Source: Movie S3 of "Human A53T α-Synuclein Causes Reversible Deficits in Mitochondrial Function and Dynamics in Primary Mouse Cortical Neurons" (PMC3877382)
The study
The authors culture cortical neurons from embryonic day 16 mice, either wild type or transgenic for human A53T α-synuclein (a mutation linked to familial Parkinson's disease), and examine mitochondrial transport, shape, membrane potential and respiration. They also test the effect of rapamycin, a drug that induces autophagy.

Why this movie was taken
It is one of three movies of mitochondria along an axon (wild type, A53T, and A53T with rapamycin); this is the A53T neuron with rapamycin. According to the text, neurons were transfected with DsRed-mito, which labels mitochondria (shown here as white on black), and at 7 days in vitro were incubated with 1 µM rapamycin for 7-9 h before live confocal imaging at 37 °C. Single panel, one frame every 8 s, 101 frames, about 13 min. No scale bar or clock is visible in the supplied frames, and the direction of the cell body is not given.

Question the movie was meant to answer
In an A53T axon treated with rapamycin, which mitochondria move and which stay in place, and how far and in which direction do they go?

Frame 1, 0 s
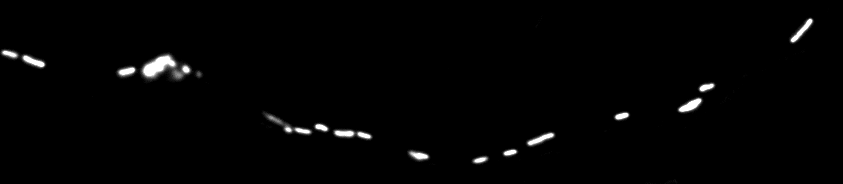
This axon houses mitochondria that supply ATP and buffer calcium far from the cell body. In axons generally, kinesin-1, coupled through Miro and TRAK adaptors, carries them outward along microtubules and dynein carries them back, while anchors such as syntaphilin hold others in place; typically only a minority move at once. Here the neuron carries human A53T α-synuclein, which may disturb this transport, and has had 7-9 h of rapamycin, which inhibits mTORC1 and induces autophagy. The movie asks which mitochondria travel, how far and which way; without a known cell-body side, the direction cannot yet be called anterograde or retrograde.

At the start, about twenty mitochondrial objects lie in single file, mostly as short separate rods aligned with the otherwise unlabelled axon, with long empty stretches between them. One thick, irregular cluster probably holds several mitochondria packed together, perhaps at a branch, varicosity or crossing neurite, but saturation hides their boundaries. Small round and fainter bodies lie beside it; their dimness could mean less DsRed-mito or a position out of focus, so it does not show lost membrane potential. Farther along, a thin, faint mitochondrion leads into a row of closely spaced rods. One frame cannot separate docked from moving mitochondria, and autophagosomes are unlabelled, so rapamycin's action is not visible here.

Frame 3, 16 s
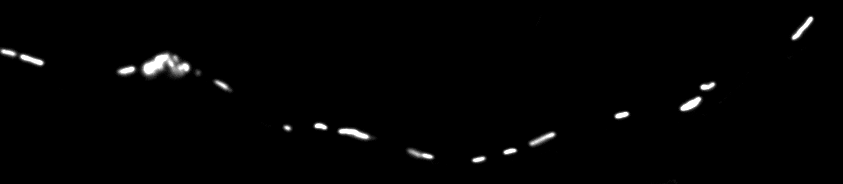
At least one mitochondrion is being carried along the axon, while most keep their places. The thin, faint one leaves the closely spaced row and moves about two body lengths toward the cluster in 8 s, a run consistent with microtubule motors. Its earlier dimness may partly have been motion blur, since it looks brighter and more compact after this run.

By 16 s its identity is uncertain: it may simply have slowed, or it may have reached the cluster, whose near side now looks rearranged, while the rod missing from the row took its place. That rod could equally have gone outward through the row, where two rods that had moved apart now form one continuous, roughly 15% brighter body with a faint tail pointing away from the cluster. A passing mitochondrion overlapping them would explain this, though contact or fusion of the two would look similar, and 8 s sampling cannot settle it.

Farther along, one irregular body becomes a dim and a bright part, probably overlapping mitochondria sliding apart, though fission is possible. Most others barely shift, as expected if anchored or paused.

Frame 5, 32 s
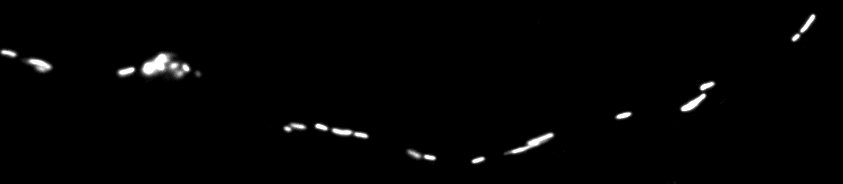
Transport in this axon runs both ways and includes a reversal. The mitochondrion that had paused between cluster and row most likely turns back: it has left that stretch by 24 s, when faint streaks lie near the small round mitochondrion, and by 32 s a rod sits beside that round body. Such a switch could reflect opposing kinesin and dynein on one organelle, though 8 s sampling leaves its identity inferred.

A second mitochondrion most likely runs outward at the same time. At 24 s a faint streak links the short rod beyond the irregular body to the long rod's small neighbour, and by 32 s a tapered body lies over that neighbour and the long rod, where the signal rises by more than a third. It may be the organelle that seemed to overlap the row at 16 s, because the continuous body there has lost its tail and is two rods again by 32 s, arguing against lasting fusion.

The farthest rod sheds a small piece that stays behind, suggesting fission or separating neighbours. Beyond the cluster's other side, a rod creeps toward it with a dim lobe alongside, perhaps a second mitochondrion or a bent end. Most others hold position.

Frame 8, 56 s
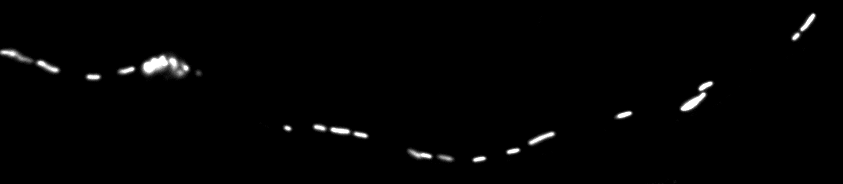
A mitochondrion appears to make a sustained run away from the cluster, past stationary neighbours. The rod beside the small round body has gone by 40 s, two row members briefly look continuous as if it overlaps them, then a dim body lies beyond the row at 48 s and past the irregular body at 56 s. The even spacing, about three body lengths per 8 s, fits one cargo carried by microtubule motors, extending the reversal noted earlier, though identity is inferred. The docked mitochondria evidently do not block the track.

Ahead of it, the faster passer continues outward: it leaves the long rod and its small neighbour much as they were, lies as faint streaks beside the parked rod at 40 s, and reaches the thick body by 48 s, which gains a tail and about a tenth more signal. Two mitochondria are therefore running the same way at once, probably with the same motor class.

Across the cluster, a rod appears by 40 s, from the cluster or from the dim lobe, then only creeps away. Its neighbour lengthens, then shortens at 56 s as a faint body links to the outermost mitochondrion, probably organelles sliding past one another, though fission or fusion remains possible.

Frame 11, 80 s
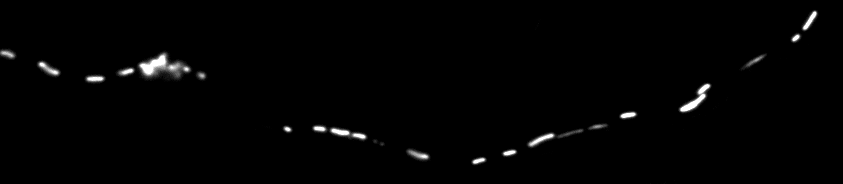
Plus-end or minus-end bias is still unknown, but the axon now carries at least three organelles away from the cluster. The earlier runner slows at 64 s beside the short rod, then most likely goes on: the long rod farther along looks doubled at 72 s, consistent with overlap, and faint streaks extend beyond it at 80 s. Such stop-and-go movement may reflect motor detachment, obstacles or opposing motors. Behind it, a small, faint organelle appears beyond the cluster at 64 s, enters the row at 72 s and has passed it by 80 s, roughly four rod lengths per step; its source is unseen.

Across the cluster, a dim body probably slides from the outermost mitochondrion past its neighbour toward the next rod, which lengthens by 80 s; overlap or fusion could explain this. The cluster's mitochondria rearrange, partly perhaps through focus, and the small body beside them brightens and edges outward. A streak appears beyond the thick body at 80 s, as that body loses the signal it had gained at 48 s, so the fast passer has probably paused there and set off outward again. Most rods remain in place.

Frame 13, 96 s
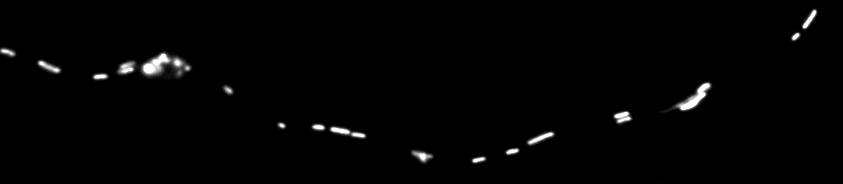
The axon is carrying several mitochondria toward the same end, and some slow or stop beside resident ones. The long-distance runner most likely arrives beside a parked rod by 88 s: two parallel rods now lie there and stay together through 96 s, so they are adjacent without evident fusion. The resident rod meanwhile shifts slightly back toward the cluster. The smaller follower slows sharply, then reaches the next mitochondrion, whose shape becomes irregular, probably through overlap.

The streak beyond the thick body extends past the two outermost mitochondria at 88 s and is gone by 96 s, so that passer most likely leaves the field outward. The small body beside the cluster, after hesitating, sets off the same way. Across the cluster, a dim organelle leaves one rod and draws alongside the next, favouring the earlier overlap over fusion. Axonal microtubules usually share one polarity, so these movers may use the same motor class. The new tail at the thick body has no clear direction.

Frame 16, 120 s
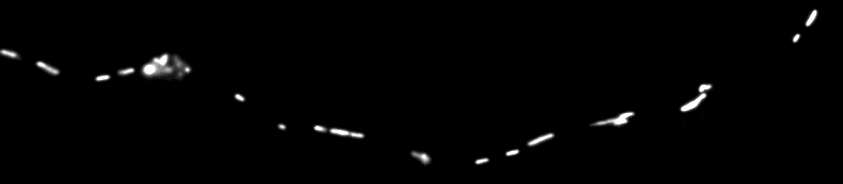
The axon now also carries mitochondria the opposite way from the earlier long-distance runner. On the cluster's far side, the dim organelle that had drawn alongside a rod most likely reverses: by 104 s it stretches into a wavy streak past the next rod, then a parked one brightens and lengthens at 112 s and recovers by 120 s, when the outermost mitochondrion looks longer. This fits one cargo retracing its path past stationary neighbours without lasting fusion, perhaps as the dominant motor switches.

The thick body's tail is gone by 104 s, just as the parallel pair gains a lobe on the side facing it. A tail then grows from the pair's cluster-facing side, so a third mitochondrion may be crossing toward the cluster, though sliding or stretching of the pair could look similar. The small body beyond the cluster advances, slips back slightly and stops, while the smaller follower remains against its resident neighbour. Most others stay parked.

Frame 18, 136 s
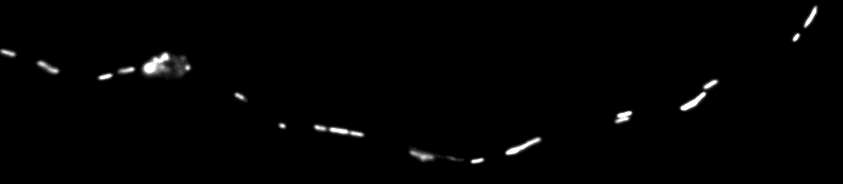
A third mitochondrion is most likely being carried toward the cluster, because the parallel pair is left as two intact rods once the tail beside it disappears; this weakens the idea that the pair itself was stretching. At 128 s the long resident rod looks thicker, with faint extensions at both ends, as expected if the traveller is overlapping it. By 136 s faint streaks lie beyond the next two residents, close to the smaller follower. Covering roughly three long-rod lengths per 8 s fits motor-driven transport opposite to the earlier long-distance run.

After this passage, the long rod itself has shifted toward the cluster and forms one continuous body with its small neighbour. The traveller may have tugged it, or its own motors may have engaged; end-to-end contact, overlap or fusion cannot be distinguished. The thick body's companion straightens and edges outward, while most other mitochondria stay parked.

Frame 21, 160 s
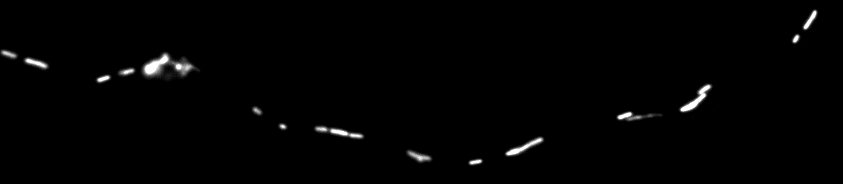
The axon carries the third mitochondrion all the way along this stretch, probably to the cluster, without the residents blocking it. Faint streaks lie between the row and the small round mitochondrion at 144 s, then beyond the small body near the cluster at 152 s. At 160 s a tail projects from the cluster's near side, where a brighter spot has appeared. The steps shorten on approach, so the cargo probably slows before arriving, though merging with the cluster cannot be shown.

Meanwhile, one member of the parallel pair, after at least 48 s beside its partner, stretches into a streak away from the cluster by 160 s. The earlier runner probably paused there without fusing and has now re-engaged its motors, though which rod was the runner is unknown. The small body near the cluster advances outward by 144 s and halts again. Across the cluster, a rod shifts toward the outermost mitochondrion, then stays put. The thick body's companion slides back over it, undoing its outward movement.

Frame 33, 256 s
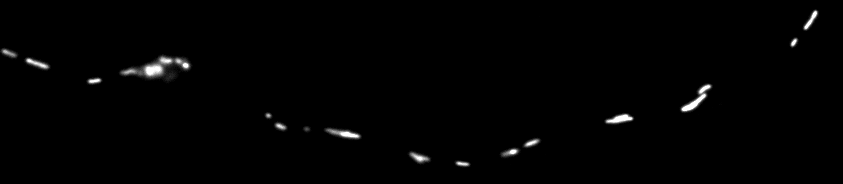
A mitochondrion makes an outward excursion and then reverses. The member of the parallel pair that had set off is most likely at the thick body by 176 s, emerges on its cluster-facing side at 192 s, is free at 200 s and back beside its old partner by 224 s. It briefly runs out again at 232 s, returns by 240 s, then creeps past that partner toward the cluster. Fast runs alternating with slow sliding fit switches in motor dominance, with drag or intermittent engagement near the resident.

The long rod also gives up part of its contents. Faint streaks link it to the parked partner at 208 s, it loses about a third of its signal, and two shorter, separated rods remain by 224 s. The parked site gains about the same amount beyond the returning runner's share, so a piece most likely ran outward and joined it; whether it overlaps or fused with the runner cannot be told. Fission or simple parting could have freed it.

Nearer the cluster, the row's rods abut, then by 256 s its first rod is no longer distinct and small bodies regroup on that side; identities are lost. Two short residents, one on either side of the cluster, also shift about a body length in the same direction, so long-parked mitochondria can still move.

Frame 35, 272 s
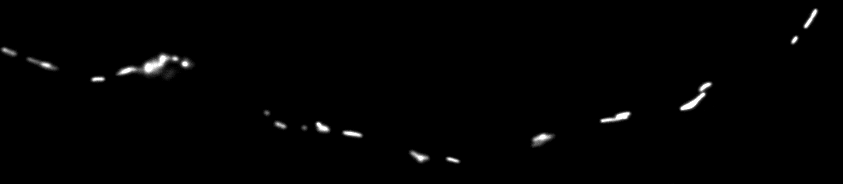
The two shorter rods left from the long rod come back together, so their separation was not permanent. The one nearer the cluster runs outward about a rod length or two by 264 s and meets its sister as a compact body with a trailing tail. At 272 s two offset layers remain, one dim, and the pair has slipped slightly outward. This looks like overlap or side-by-side contact, perhaps with one tugging the other, although fusion is not excluded.

In the parallel pair, one mitochondrion keeps sliding past its partner toward the cluster, much more slowly than the earlier runs, as if dragged or intermittently driven.

In the row, a continuous body separates at 272 s into two rods, the freed one displaced toward the cluster; abutting or overlapping mitochondria probably parted, though fission is possible. A short resident also shifts about a body length toward the cluster. On the cluster's other side, a rod dims and stretches toward it, perhaps beginning to move. The outermost mitochondria stay parked.

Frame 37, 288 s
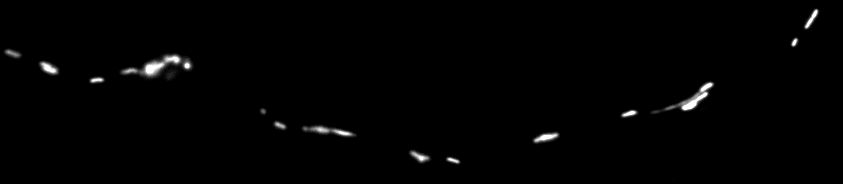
Mitochondria parked beside the resident rod launch outward again, at the speed of the earlier fast runs. The group barely changes until 280 s, but by 288 s a single rod remains, shifted slightly outward, while a faint streak stretches alongside the thick body to its companion. More than half of the site's signal leaves, so the rod creeping toward the cluster has most likely reversed and taken the added piece with it, moving together or as one fused body. Slow sliding therefore did not mean permanent docking. Opposing motors, or release from contact with the resident, could explain the switch.

Across the cluster, a tail joins the stretched rod at 280 s and is gone by 288 s, leaving that rod shorter and brighter, while the rod at the cluster's edge has dimmed. A mitochondrion has therefore probably left the cluster and caught up with it; a retracting extension is possible.

The long rod's two layers draw into one compact body, through alignment or fusion. In the row, the freed rod and its neighbour rejoin as a dim, continuous band, weakening fission as the reason they parted.

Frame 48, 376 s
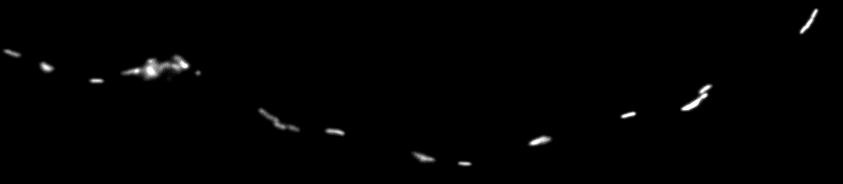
Mitochondria launched outward at 288 s most likely leave the visible axon: a long streak reaches the far end's small piece at 296 s, and by 304 s the far group looks and shines as before, so nothing stayed there. The thick body is likewise unchanged, so the cargo passed all these residents within about 16 s.

Within the row, transport is toward the cluster, and the dim band resolves into separate mitochondria. It compacts by 304 s, spreads into two end-to-end parts at 320 s, and by 336 s one part has most likely passed the neighbouring resident, forming a bent chain with the small round body's position. A small, dim mitochondrion stays behind until it slides up to that resident by 360 s. Passing and parting favour overlap over lasting fusion, with pauses at residents perhaps reflecting drag or intermittent motor engagement.

A short rod beyond the row shifts outward about a body length by 360 s, and a tiny body emerges from the cluster by 376 s. The far end's small piece moves up against the outermost rod, contact or fusion. Across the cluster, a faint link joins two residents at 360 s, then one looks smaller; a partner may have left outward. Most residents stay parked.

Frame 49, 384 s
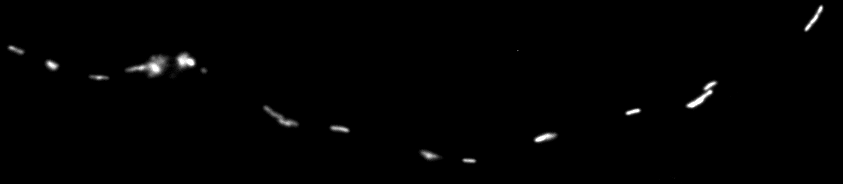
The cluster separates into at least two groups of mitochondria, supporting the earlier inference that it holds several organelles packed together. The thin, bent mitochondrion that bridged its two bright parts at 376 s is gone 8 s later. A dim lobe now lies against one part, while the other is more compact and brighter. The bridge most likely slid or folded into one or both neighbours; fission at its middle would look similar, and a focus change could contribute.

The tiny body that emerged from the cluster has paused, since its position relative to the cluster barely changes once the drift shared by the whole axon is discounted. In the row, the small mitochondrion trailing the bent chain draws in against it, shortening the chain, probably by overlap or contact. Across the cluster, the nearest resident becomes thinner, dimmer and longer, so it may be stretching or being passed. The other residents stay parked.

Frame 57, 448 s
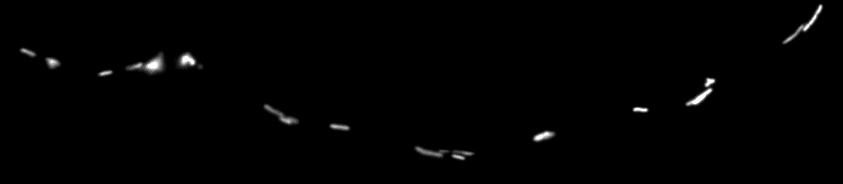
A mitochondrion most likely leaves the cluster and runs outward through most of the residents. Faint streaks lie between cluster and row at 416 s, the bent chain brightens at 424 s and recovers by 432 s, streaks appear beyond the next rod at 440 s, and a thin body lies alongside the short rod beyond the irregular body at 448 s. Its pace fits motor transport with brief slowing at the row, though its exact source is unseen; the tiny body stays beside the cluster.

At the far end, another mitochondrion enters this stretch from beyond the outermost rod. Its tip appears at 392 s, overlaps the rod at 400 s, and by 408 s two parallel mitochondria lie there with about 1.6 times the earlier signal. It might be the cargo that left outward about 100 s before, now returning, but nothing links them directly. One of the two then slides toward the cluster, slowly then faster, until they are nearly end to end.

The irregular body beyond the row resolves into two parts by 400 s, while the long rod's compact body stays whole. Across the cluster, the stretched resident shortens as the next one briefly lengthens, suggesting a mitochondrion passed between them; the outermost then edges inward. Other residents mostly stay parked.

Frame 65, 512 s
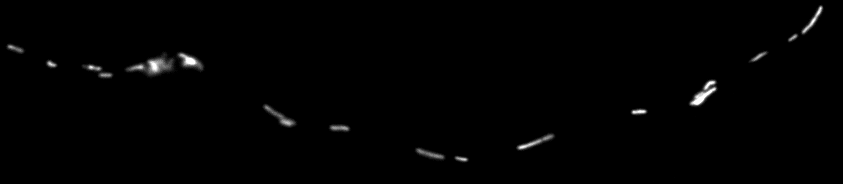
The outward runner most likely keeps going but in stop-and-go fashion. By 456 s it appears as a streak just beyond the long rod's compact body, then slows, sits against the next parked resident, at the former parallel-pair site, through 488 s, and is gone by 504 s, when the thick body gains bulk and probably holds it. It stalls beside a resident and leaves it intact, consistent with drag or motors disengaging rather than fusion.

After this passage, the mitochondria at the long-rod site slide from overlapping to nearly end to end by 472 s. A gap that opens at 496 s closes again by 504 s, so they probably remain separate organelles.

At the far end, the inner mitochondrion breaks free of the outermost one, then by 504 s parts into a piece creeping toward the cluster and a smaller one left behind. Fission is plausible, although two aligned mitochondria separating would look the same.

Across the cluster, the outermost resident moves outward about a body length by 472 s and parks. Its irregular neighbour is smaller by 512 s as a thin body appears beside the next resident, suggesting a mitochondrion left toward the cluster.

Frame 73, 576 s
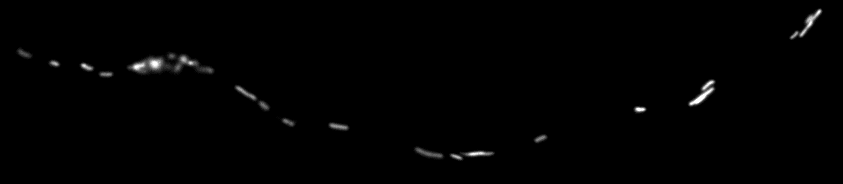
The axon hauls a mitochondrion from the long-rod site off toward the cluster, after the two there had stayed in or near contact for more than a minute and a half. The longer, brighter member parts from its short, dim partner by 520 s, slides over it at 536 s, draws back end to end, then breaks away and abuts the short rod nearer the cluster by 576 s. Their length and brightness differences survive contact, arguing against fusion, which should mix matrix DsRed. Slow oscillation followed by a run fits opposing motors, perhaps with release of a tether.

At the far end, the piece creeping toward the cluster most likely reaches the thick body at 520 s, as that body gains an outward tail. By 552 s a streak runs outward to the outermost group, where parallel rods lie by 568 s: either that piece reversing or the earlier runner continuing.

A small body leaves the cluster by 520 s, stalls, then slips back toward it by 576 s. The bent chain separates, and its longer member shifts toward the cluster by 576 s. Across the cluster, the outermost resident edges inward.

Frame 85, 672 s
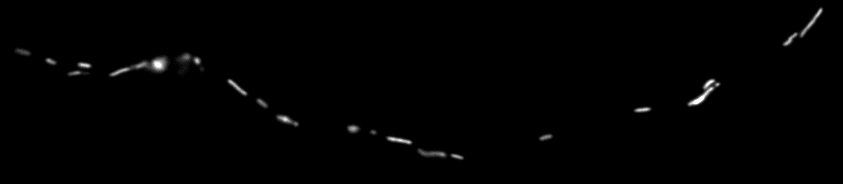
The mitochondrion that left its partner keeps moving toward the cluster, sliding over both the short rod and the dim irregular body before running free by 672 s. Crossing takes most of this interval, far slower than earlier runs, consistent with drag or intermittent motor engagement. The irregular body stays dim and the traveller bright, so prolonged contact again shows no sign of fusion and matrix mixing.

Two tiny mitochondria go the other way, most likely shed from the chain's outermost small body, which dims by more than half as they appear at 584-592 s. One parks just beyond the next rod. The other shows as faint traces beyond the irregular body at 608 s and past the long rod's remnant at 616 s, passes the thick body by 656 s, and slips back against its companion. The rod they first passed becomes compact by 640 s, through rounding, rotation or fission.

The chain lengthens, then probably releases a mitochondrion outward to the next resident by 672 s. Across the cluster, one resident creeps past its neighbour and a thin mitochondrion stretches out from the cluster behind it, the same axonal direction as the freed rod.

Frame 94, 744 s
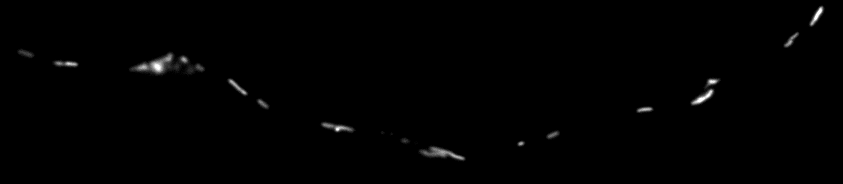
The rod that had broken free toward the cluster reverses within 16 s. By 688 s it has most likely slid back over the dim irregular body, and by 696 s a bright rod lies at that body's outer end, over the short rod. It then creeps partway back, leaving offset layers, so escape from a resident did not commit it to one direction. A small mitochondrion probably continues outward from this group, as faint traces at 704 s lead to a dot that stalls short of the next resident. The tiny runner beside the thick body probably goes on too: it is gone by 680 s, when faint dots lie short of the far group, then between its parted members at 688 s.

In the row, one mitochondrion loses its tail as a dot appears beside the next resident, suggesting fission or parting of neighbours. The shortened body then follows outward, end to end with that resident by 744 s, while the dot stays distinct. A dim body ahead also advances outward, then parks.

Across the cluster, the thin mitochondrion comes free by 688 s, as the dim organelle streaks toward it, hovers beside the cluster, and has probably gone back in by 720 s. The remaining rod moves away and abuts its neighbour.

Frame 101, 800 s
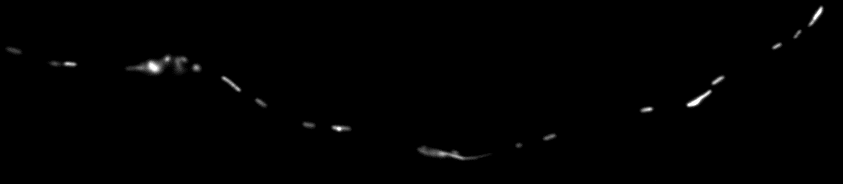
The axon keeps separating mitochondria that had been end to end, again favouring contact over lasting fusion. The body that had followed outward from the row reverses, parting from its resident by 760 s and creeping toward the cluster before parking. The dim body and dots beyond that resident have most likely joined the irregular body and its overlapping rod by 752 s. At 800 s a thin, dim tail extends outward from this group, probably a mitochondrion starting a run.

Near the thick body, a resident dims and stretches outward at 752 s, then shortens and brightens almost in place: a brief tug or a passing organelle. The thick body's companion unbends and lines up end to end with it. At the far end, an irregular body resolves into two pieces by fission or parting; the inner one advances toward the cluster at 800 s. Across the cluster, the outermost resident edges outward and its neighbours separate.

Transport stays bidirectional and stop-and-go to the end, but without the cell-body side or a comparison axon, this movie cannot show rapamycin's effect.

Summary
Mitochondria in this axon form a chain of mostly parked residents, crossed by a mobile minority. In other axons, kinesin and dynein drive such runs along microtubules while anchors hold the residents; none of these proteins is labelled here. One fast mitochondrion most likely ran outward from near the row, paused at the thick body and left the field (24-96 s). Another reversed near the cluster and followed past several residents (32-88 s), stopping beside a parked rod to form the parallel pair. A third crossed the same stretch toward the cluster (96-160 s). From 160 to 240 s a pair member left outward, returned and was joined by a piece of the long rod; both most likely left past the far end by 304 s. A mitochondrion entered from that end at 392-408 s. The cluster split into at least two groups at 384 s and probably released an outward runner (416-504 s). Later, one rod slid slowly over its neighbours (576-672 s), broke free, then reversed by 688 s, while a tiny mitochondrion ran outward to the thick body (584-656 s). Residents also crept, met and parted, so parking was not permanent. At 800 s a tail probably marks another outward run. Many meetings resolved into separate bodies, favouring contact over lasting fusion, although fission and fusion were never excluded.

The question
The movie answers this partly. The thick body, the cluster and the outermost groups stay close to their starting places (compare 0, 448 and 800 s), though their members rearrange. Most short rods park for long periods, then shift by a body length or more. The longest runs cover most of the stretch between row or cluster and thick body, or go beyond it: outward at 24-96 s, 32-88 s, 416-504 s and 584-656 s, and toward the cluster at 96-160 s. The 288-304 s run goes outward from the pair site past the far end; 688 s shows a reversal. Movement is therefore bidirectional, with more long runs outward than toward the cluster. Micrometre distances and anterograde or retrograde direction cannot be given without a scale or cell-body side. Fast movers' identities are inferred across 8 s gaps. In the companion movies the wild-type axon also shows runs both ways and the untreated A53T axon fewer and mostly shorter ones, but one axon per condition cannot establish a rapamycin effect.

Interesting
First, moving mitochondria repeatedly slow or stop beside residents. Residents may mark sites of drag, tethering or local calcium, which arrests Miro-linked motors in other neurons (PMC4211407). I am fairly confident of the pauses, not the cause. Faster imaging with calcium and syntaphilin reporters, or syntaphilin knockdown, would test this.

Second, neighbours stay in contact for a minute or more yet separate with different brightness (472-576 s and 576-672 s). This argues against complete matrix mixing; in other cells, contiguous mitochondria can couple electrically without sharing matrix protein (PMC3981180). Confidence is moderate: overall signal falls by about 60% during the movie, probably mostly by bleaching, so only same-frame comparisons count, and thickness and focus also matter. Photoactivating a matrix label in one partner would show whether it transfers.

Third, the cluster both releases and probably receives mitochondria (136-160 s, 376 s, 416-448 s), so it may be a reservoir at a branch or varicosity, or a stalled accumulation. Exchange is likely; its function is a guess. An axon fill, synaptic and autophagosome markers, and photoactivation inside the cluster would distinguish these.

